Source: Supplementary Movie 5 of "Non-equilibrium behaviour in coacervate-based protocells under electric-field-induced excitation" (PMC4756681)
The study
The authors make membrane-free droplets (coacervates, used as simple artificial cell models) by mixing positively charged poly-L-lysine (PLL) with a negatively charged 21-nt single-stranded DNA oligo in a microfluidic channel. They apply electric fields of different strengths and film the droplets. No living cells are involved.

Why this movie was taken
It is one of a series at increasing field strength; this one is at 70 V/cm, applied along the channel. Confocal fluorescence is combined with the optical (grey) image in a single panel. PLL carries FITC (green) and the oligo carries Cy5 (red), so yellow to orange should mean both are present. The vertical strip is the channel (80 µm wide, 25 µm deep). Before the field, droplets are typically about 20 µm across. Electrode polarity is not marked, and the exact moment of switching on is not stated. There are 46 frames, about 1 s apart in real time (45 s in total). Scale bar 50 µm.

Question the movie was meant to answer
What, if anything, happens to the droplets' interior, outline, position and surroundings at this field strength?

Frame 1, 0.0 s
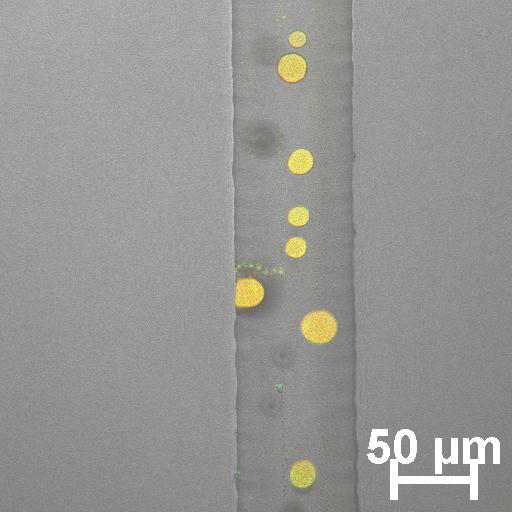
The droplets here are complex coacervates: polycationic PLL and the anionic 21-nt oligo bind through many weak charge pairs, release their small counterions, and condense into a polymer-rich liquid that coexists with a dilute solution. No membrane encloses them; interfacial tension rounds them up, and in such liquids the chains generally stay mobile and can exchange with the surroundings. A field along the channel pulls the two polymers in opposite directions, moves small ions, and can drive flow in and around the droplets. The experiment asks whether 70 V/cm overcomes that cohesion or merely stirs and moves the droplets.

These coacervates are not fresh: the 50 V/cm recording of the same series ends with the same droplets in the same places, so they have already been through one field exposure. They have recovered from it. FITC-PLL and Cy5-oligo fill each droplet together, without visible vacuoles, and the fluid outside is nearly dark, so most labelled polymer is condensed. Free droplets, about 11–23 µm across, have smooth, round outlines, as expected of a relaxed liquid. One droplet is flattened against the channel wall, probably wetting it. The faint, PLL-rich specks beside it are tiny coacervates left from the 50 V/cm run, where they appear as that droplet breaches. Blurred shadows are likely droplets at other depths. The small drift in oligo-to-PLL signal along the channel also occurs at 10 V/cm, so it is mostly uneven detection rather than composition.

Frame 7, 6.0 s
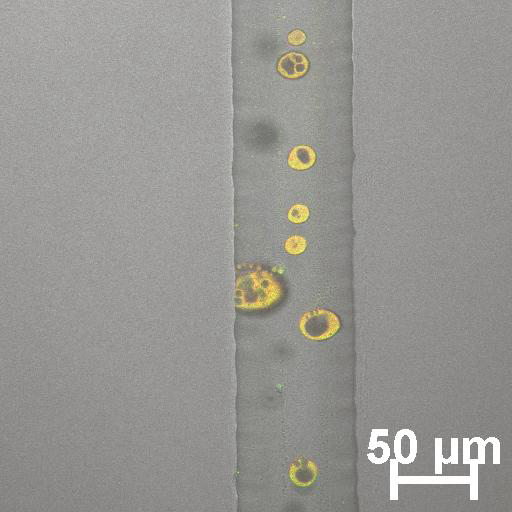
The coacervates are splitting internally into polymer-rich and dilute liquid, and the abrupt, near-simultaneous onset suggests the field came on at about 3–4 s. They stay uniform through 3 s; small vacuoles poor in both PLL and oligo then appear, first clearly in the wall droplet, and within another second in nearly all. Neighbouring vacuoles probably fuse to lower interfacial area: the large free droplet goes from several cavities at 5 s to one dominant cavity at 6 s, while the smallest droplets have only tiny ones. The field probably loosens PLL–oligo pairing and drives ions, drawing in water; local heating could contribute.

The two polymers also shift against each other. From 4–5 s the oligo signal in each free droplet lies about 0.2–0.5 µm farther ahead, in the direction the droplets begin to move, relative to PLL than before. A field pulling polyanion and polycation apart would do this, and it would put the anode ahead of the droplets, though polarity is unmarked.

Free droplets also flatten along the field, widen across it and shift slightly along the channel, so electrical and flow stresses now rival interfacial tension. The wall droplet's section nearly doubles, by swelling or spreading, and reaches the nearby specks, which held their positions through 5 s. The lowest droplet's rim is open at its leading end, where its vacuole probably begins to discharge.

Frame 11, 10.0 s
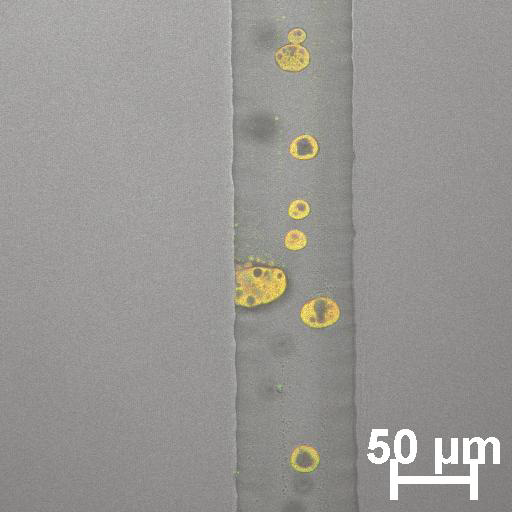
The coacervates are now cycling: vacuoles form, merge, vanish and form again, so the field keeps driving dilute liquid out of the PLL–oligo phase without dissolving it. In the large free droplet, the cavity grows until its rim is breached at 7 s. It is gone by 8 s, leaving several small vacuoles, and a larger one returns by 9–10 s. This supports the earlier guess of discharge at a thin rim, though a cavity leaving the focal plane could mimic some losses. Other droplets repeat this over a few seconds but out of step: the lower small one clears at 9 s, the wall droplet loses its main cavity by 10 s. Each probably follows its own growth and rupture.

Free droplets also migrate the same way along the channel, larger ones generally faster (about 2 µm/s), while nearby specks stay put, probably stuck. Electrophoresis or electroosmotic flow could drive this. The uppermost pair now touches without fusing.

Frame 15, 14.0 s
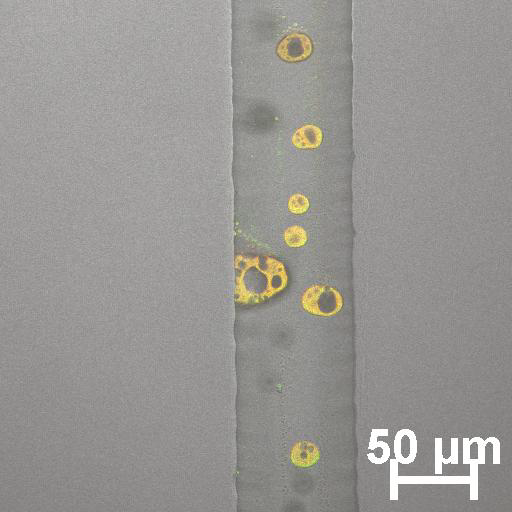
The coacervates stay liquid while repeating their vacuole cycle, as the uppermost pair shows: it fuses between 10 and 11 s and rounds up into one droplet. That droplet develops a dominant cavity by 12 s but then barely migrates, unlike the large free droplet (still nearly 2 µm/s). It may be dragging on the channel floor or ceiling, so size alone does not set speed.

The cycle's order is now clearer: after clearing at 11 s, the second droplet forms about four vacuoles at 12 s, three at 13 s, then one large cavity with small ones. The wall droplet fills with many vacuoles by 12 s, and these give way to a large central cavity by 14 s, as expected from coalescence. Emptying is faster: the smaller droplets and the lowest one each lose a main cavity within a second, favouring rupture.

Small bodies along the wall droplet's edge disappear, probably reabsorbed, while a PLL-rich trail of specks appears beside it, possibly expelled polymer or flow-swept debris.

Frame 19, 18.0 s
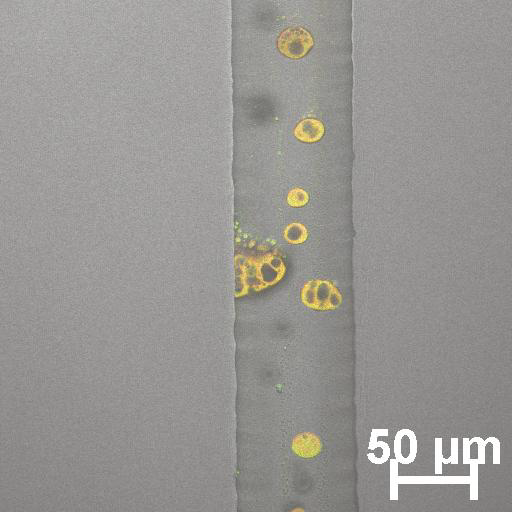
The wall droplet now gives the clearest evidence that vacuoles empty by rupture. Its central cavity swells until only a thin PLL–oligo film remains on the side facing the direction of migration at 15 s. At 16 s that film is broken and the cavity opens to the outside; by 17 s the liquid has closed the gap, and new vacuoles enlarge by 18 s. Fast resealing is expected of a membrane-free liquid under interfacial tension. The large free droplet empties by 16 s and refills by 18 s, while the lowest loses its single cavity between 17 and 18 s.

The trail beside the wall droplet becomes a band of discrete, PLL-rich droplets, some with more oligo signal by 18 s, making debris less likely. They probably condense from expelled polymer, but began before this breach, so earlier discharges or steady leakage may contribute. Fainter specks also appear ahead of the large free and second droplets. Migration continues, but the large droplet slows to about 1 µm/s, weakening the size–speed trend.

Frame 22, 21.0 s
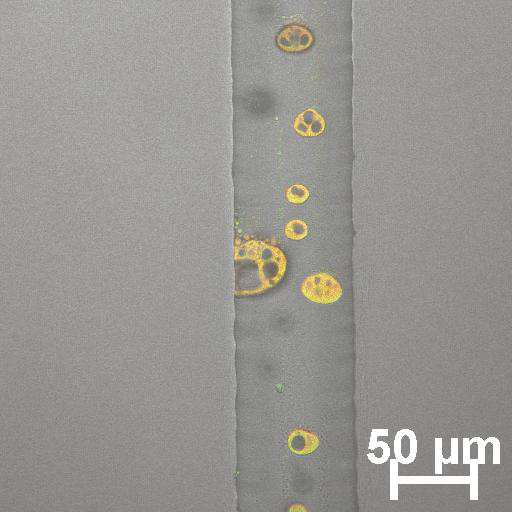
The coacervates keep cycling, and the large free droplet now runs through merger and discharge in two seconds. Its three or so vacuoles at 18 s become one dominant cavity at 19 s; by 20 s that is gone, leaving small vacuoles that are smaller still at 21 s. The lower small droplet empties by 19 s, stays nearly uniform at 20 s and has a cavity again at 21 s, so refilling takes about two seconds. Thin PLL–oligo films temporarily hold vacuoles apart: three sit foam-like in the second droplet, while two in the wall droplet at 20 s give way to one large cavity by 21 s, probably after their film ruptured.

The wall droplet's edge swells toward the expelled droplets and their band thins, so some are probably reabsorbed. Those nearest carry relatively more oligo, while farther ones are PLL-rich. A simple outward pull on PLL does not explain this, because inside the parent droplets the oligo is still the polymer displaced toward the leading side, even in the lower small droplet while it is free of vacuoles. Perhaps polymers leave and re-condense in different proportions. Free droplets still migrate at roughly 0.6–1.5 µm/s, including the once-stalled uppermost one, so any drag on it was not permanent.

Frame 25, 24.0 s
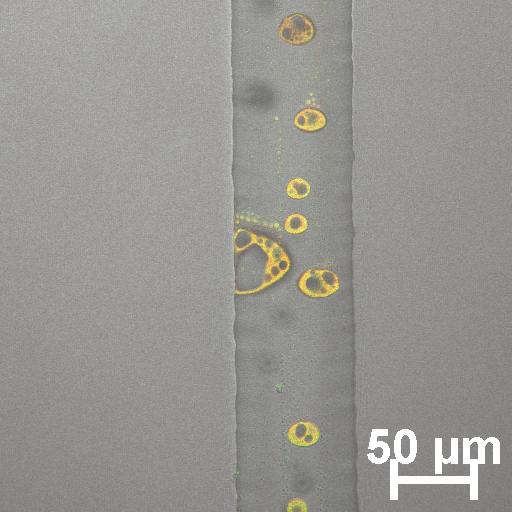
The coacervates discharge dilute liquid and, at least in part, polymer, and the second droplet now links the two. Its three foam-like vacuoles give way to small ones by 22 s, and a faint haze ahead of it resolves into discrete droplets at 23–24 s as it refills. Polymer carried out or released at rupture probably re-condenses within a second or two. The nearest of these droplets carry more oligo and the farther ones look PLL-rich, the same gradient as beside the wall droplet. Its cause is unclear: within the parent droplets oligo, not PLL, is displaced to this leading side, so field-driven sorting of the two polymers would have to act differently once they have left the dense liquid.

In the wall droplet, two side vacuoles fuse at 22 s. By 23 s that cavity is gone while the main one is larger, favouring internal merger, though outward leakage is possible. The oligo-containing bodies at its edge vanish, probably reabsorbed, as a new PLL-rich arc condenses farther out.

The two small droplets go from one cavity, through emptying, to one again in two to three seconds. Migration continues at about 0.8–1.7 µm/s; the formerly stalled uppermost droplet is now among the fastest.

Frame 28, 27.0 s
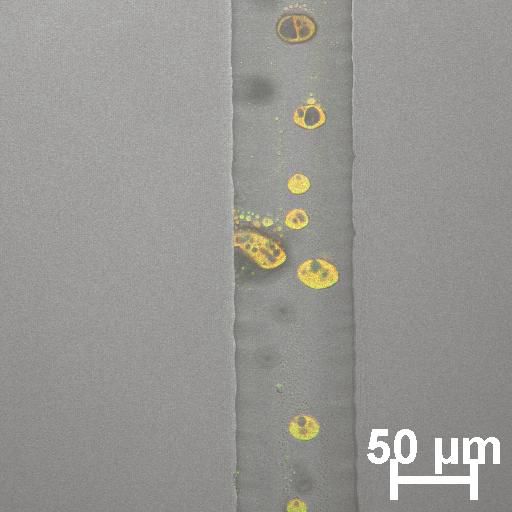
The wall coacervate ruptures again, this time on the side facing away from migration, so a breach probably occurs wherever the PLL–oligo film is thinnest rather than at a fixed pole. The film closing its central cavity is gone by 25 s, and the remaining crescent retracts into a blunt, vacuole-filled lobe by 27 s, as interfacial tension would drive. Its section shrinks sharply, so much of its earlier expansion was probably retained dilute liquid. Only a few specks remain in the vacated space, while the PLL-rich band persists ahead and some of its droplets enlarge. This favours field-directed polymer release over breach debris as the band's main source.

The large free droplet merges two vacuoles by 25 s, empties by 26 s and forms small ones by 27 s. Droplets ahead of the second coacervate coarsen, probably by fusing. The uppermost one's vacuoles merge into two main cavities as an oligo-containing arc appears ahead, so expelled droplets are not always PLL-rich.

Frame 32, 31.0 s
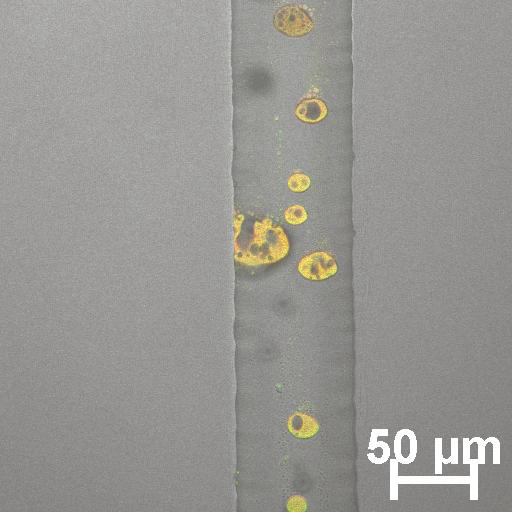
The wall coacervate rebuilds and breaches again within four seconds, so rupture does not exhaust the field-driven cycle. Its many vacuoles give way to two large ones at 28 s and one main cavity beside the wall at 29 s, while the body refills the vacated space. By 31 s that cavity opens on the side facing migration, opposite the last breach, supporting rupture wherever the film is thin. Polymer-rich area regrows too, so the earlier shrinkage was not only lost dilute liquid; polymer probably also moves through the focal plane.

As its front advances, the band of PLL-rich droplets meets it at 30 s and is largely gone at 31 s, leaving a lobed edge, probably from reabsorption. Polymer is thus partly recycled.

The second droplet empties at 28 s and refills by 29 s; an oligo-containing haze ahead then resolves into droplets. The uppermost coacervate loses a dominant cavity after 30 s. The larger droplets in the upper group migrate at about 1 µm/s, smaller ones at 0.2–0.6, modestly reviving the size trend.

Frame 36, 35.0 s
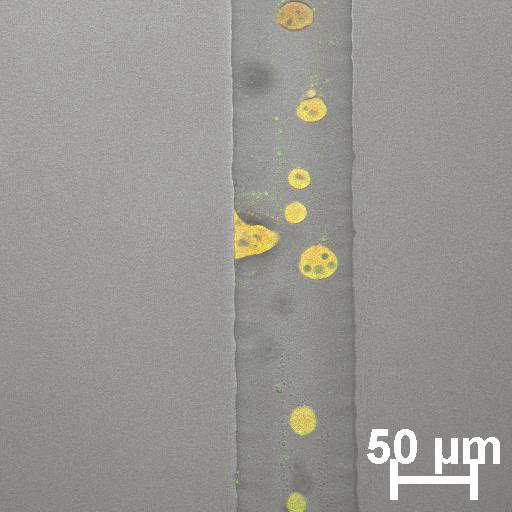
The coacervates now relax instead of cycling, suggesting the field was switched off at about 32–33 s. Migration has stopped in all the free droplets I can follow by 33 s, and large cavities no longer rebuild: the lower small droplet loses a large cavity between 32 and 33 s and stays uniform, although it previously refilled in about two seconds. The forward displacement of oligo relative to PLL also fades within about 1–3 s, so the two polymers mix again. Loss of the driving force fits these simultaneous changes better than exhaustion of individual droplets.

The large free droplet rounds up as interfacial tension takes over. Its central vacuole shrinks as a sphere without a visible breach, so dilute liquid may return through the PLL–oligo phase. The wall droplet, breached again at 32 s, collapses by 33 s into a pointed wedge. Its tip then retracts about 3–4 µm by 35 s while its base stays on the wall, as expected when interfacial tension reshapes a wetting liquid.

Expelled polymer does not return as quickly. A faint PLL-rich arc, new at 32 s, stays ahead of the wall droplet, while bodies ahead of the second coacervate have probably fused into one oligo-containing droplet that touches it without merging.

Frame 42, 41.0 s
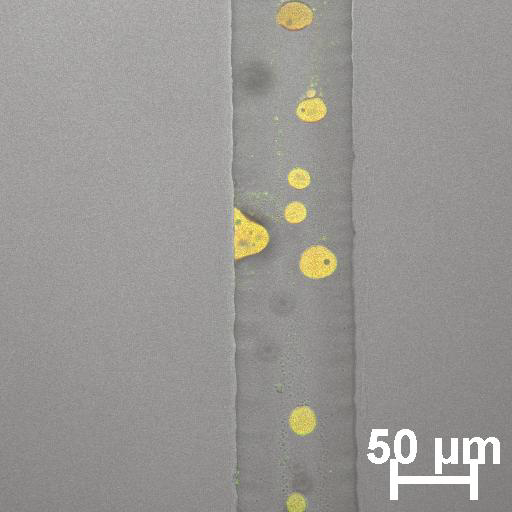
The coacervates keep returning to a uniform PLL–oligo liquid, with no renewed migration or vacuole growth, which strengthens the case that the field is off. The large free droplet drops from four vacuoles at 35 s to three at 36 s and one at 37 s. The survivor does not grow, so coalescence is unlikely. The lost ones lay near the rim and probably emptied through it, though some could have left the focal plane. The last shrinks little through 41 s, which weakens my earlier idea that dilute liquid mainly returns through the polymer phase. The small upper droplet becomes almost uniform, while the second and uppermost keep only small vacuoles.

The wall droplet goes on rounding: its tip retracts about another 6 µm into a rounded cap while its base stays on the wall and creeps slightly along it. Retraction slows from almost 2 µm/s just after 35 s to about 0.5 µm/s, as expected when interfacial tension runs down the curvature it feeds on. It still holds several vacuoles.

Expelled polymer lags: specks persist, and the satellite still touches the second droplet unmerged.

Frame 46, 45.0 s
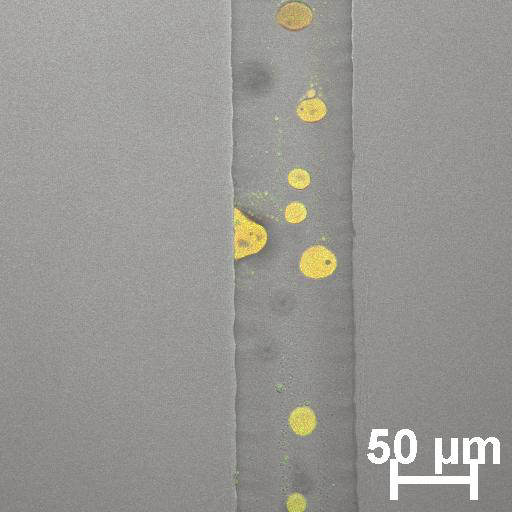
The coacervates continue relaxing, now slowly, and still without migration or new vacuoles. The second droplet's small vacuole looks somewhat smaller at 45 s than at 41 s but is still visible, beside a faint, broader patch that is probably a vacuole out of focus; the wider vacuole in the large free droplet does not measurably change. This leaves it open whether dilute liquid returns through the PLL–oligo phase: a smaller vacuole has more surface per volume and higher Laplace pressure, so it should vanish sooner, but slow drift out of focus could look similar. The wall droplet's cap retracts only about 1 µm more, and it keeps several vacuoles.

The PLL-rich specks ahead of the wall droplet become more distinct, perhaps by coarsening or settling into focus, and the second droplet's satellite remains unmerged. So at 70 V/cm the field drove repeated vacuole growth and rupture, deformation, migration, a small displacement of oligo against PLL, and polymer release without dissolving the coacervates. Shape and interior recover largely within seconds, but the expelled polymer has not been fully recovered.

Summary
The droplets are a dense PLL–oligo liquid held together by many reversible charge pairs and rounded by interfacial tension. They are the same droplets seen at the end of the 50 V/cm recording, recovered and nearly uniform, with a few expelled specks left over from it. They stay uniform through 3 s. The field probably comes on at 3–4 s, since vacuoles poor in both polymers appear in nearly all droplets by 6 s. From then until about 32 s each droplet cycles on its own schedule: small vacuoles form, merge, empty and return within seconds. The wall droplet shows open breaches at 16, 25 and 31 s, and its gap closes by 17 s, as a membrane-free liquid allows. Free droplets flatten along the field and move the same way at roughly 0.2–2 µm/s, while two fuse at 10–11 s. Throughout, oligo is displaced slightly ahead of PLL inside the droplets. Polymer-rich specks, often PLL-rich, condense ahead of several droplets, and some are probably reabsorbed. At about 32–33 s migration, refilling and the oligo displacement end together, so the field was probably switched off. The droplets then become more uniform, though some vacuoles and specks remain at 45 s.

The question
At 70 V/cm the interior repeatedly forms and discharges vacuoles (14, 24, 31 s). The outline deforms and sometimes ruptures (16, 25, 31 s). The droplets migrate, with net shifts of about 21–39 µm between 0 and 45 s, and the surroundings gain small polymer-rich droplets (24, 31 s). The coacervates are not dissolved. Interiors largely recover by 45 s, but the uppermost droplet is still oval, so shape recovery is incomplete in places. The movie answers clearly what happens, but only partly why. Switching times are inferred and polarity is unmarked. The first 3 s and the end serve as a field-free baseline, but the droplets' earlier exposure means the effect of 70 V/cm alone cannot be separated from history. In the sampled frames of the 10 V/cm recording the droplets keep their places and show no vacuoles, which fits a field-strength effect. One optical plane cannot separate every rupture from movement out of focus.

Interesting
1. The field displaces the two polymers within the dense liquid. Oligo is enriched at the leading face and PLL at the trailing one, even in vacuole-free droplets (19–20 s), and this fades once migration stops. Uneven detection is unlikely, because the shift appears and fades with the probable field. That would place the anode ahead. Yet expelled droplets on the leading side are usually PLL-richer than the parent, most so farther out (24 s), the opposite of simple sorting. I am fairly sure of both patterns, less of their causes; FITC is also pH-sensitive. Reversing polarity, swapping the dyes and measuring calibrated ratios would test it.

2. The wall droplet shifts along the wall by over 30 µm, and its contact widens from about 19 to 31 µm (0 versus 45 s). Its contact line is therefore mobile, perhaps through field-aided wetting or uptake of an out-of-focus neighbour. I am confident of the shift, not the cause. Fast z-stacks and different wall coatings would help.

3. After the probable switch-off, one vacuole in the large droplet persists without measurable shrinkage from 37 to 45 s, while the small droplets are nearly clear. Both it and the second droplet's vacuole are gone when the same droplets appear at the start of the 100 V/cm recording, after an unknown interval. Slow return of dilute liquid through the polymer phase or late emptying at the rim could explain this; I am moderately unsure. Volumetric imaging of vacuole shrinkage, with FRAP and varied salt, would distinguish these from drift out of focus.

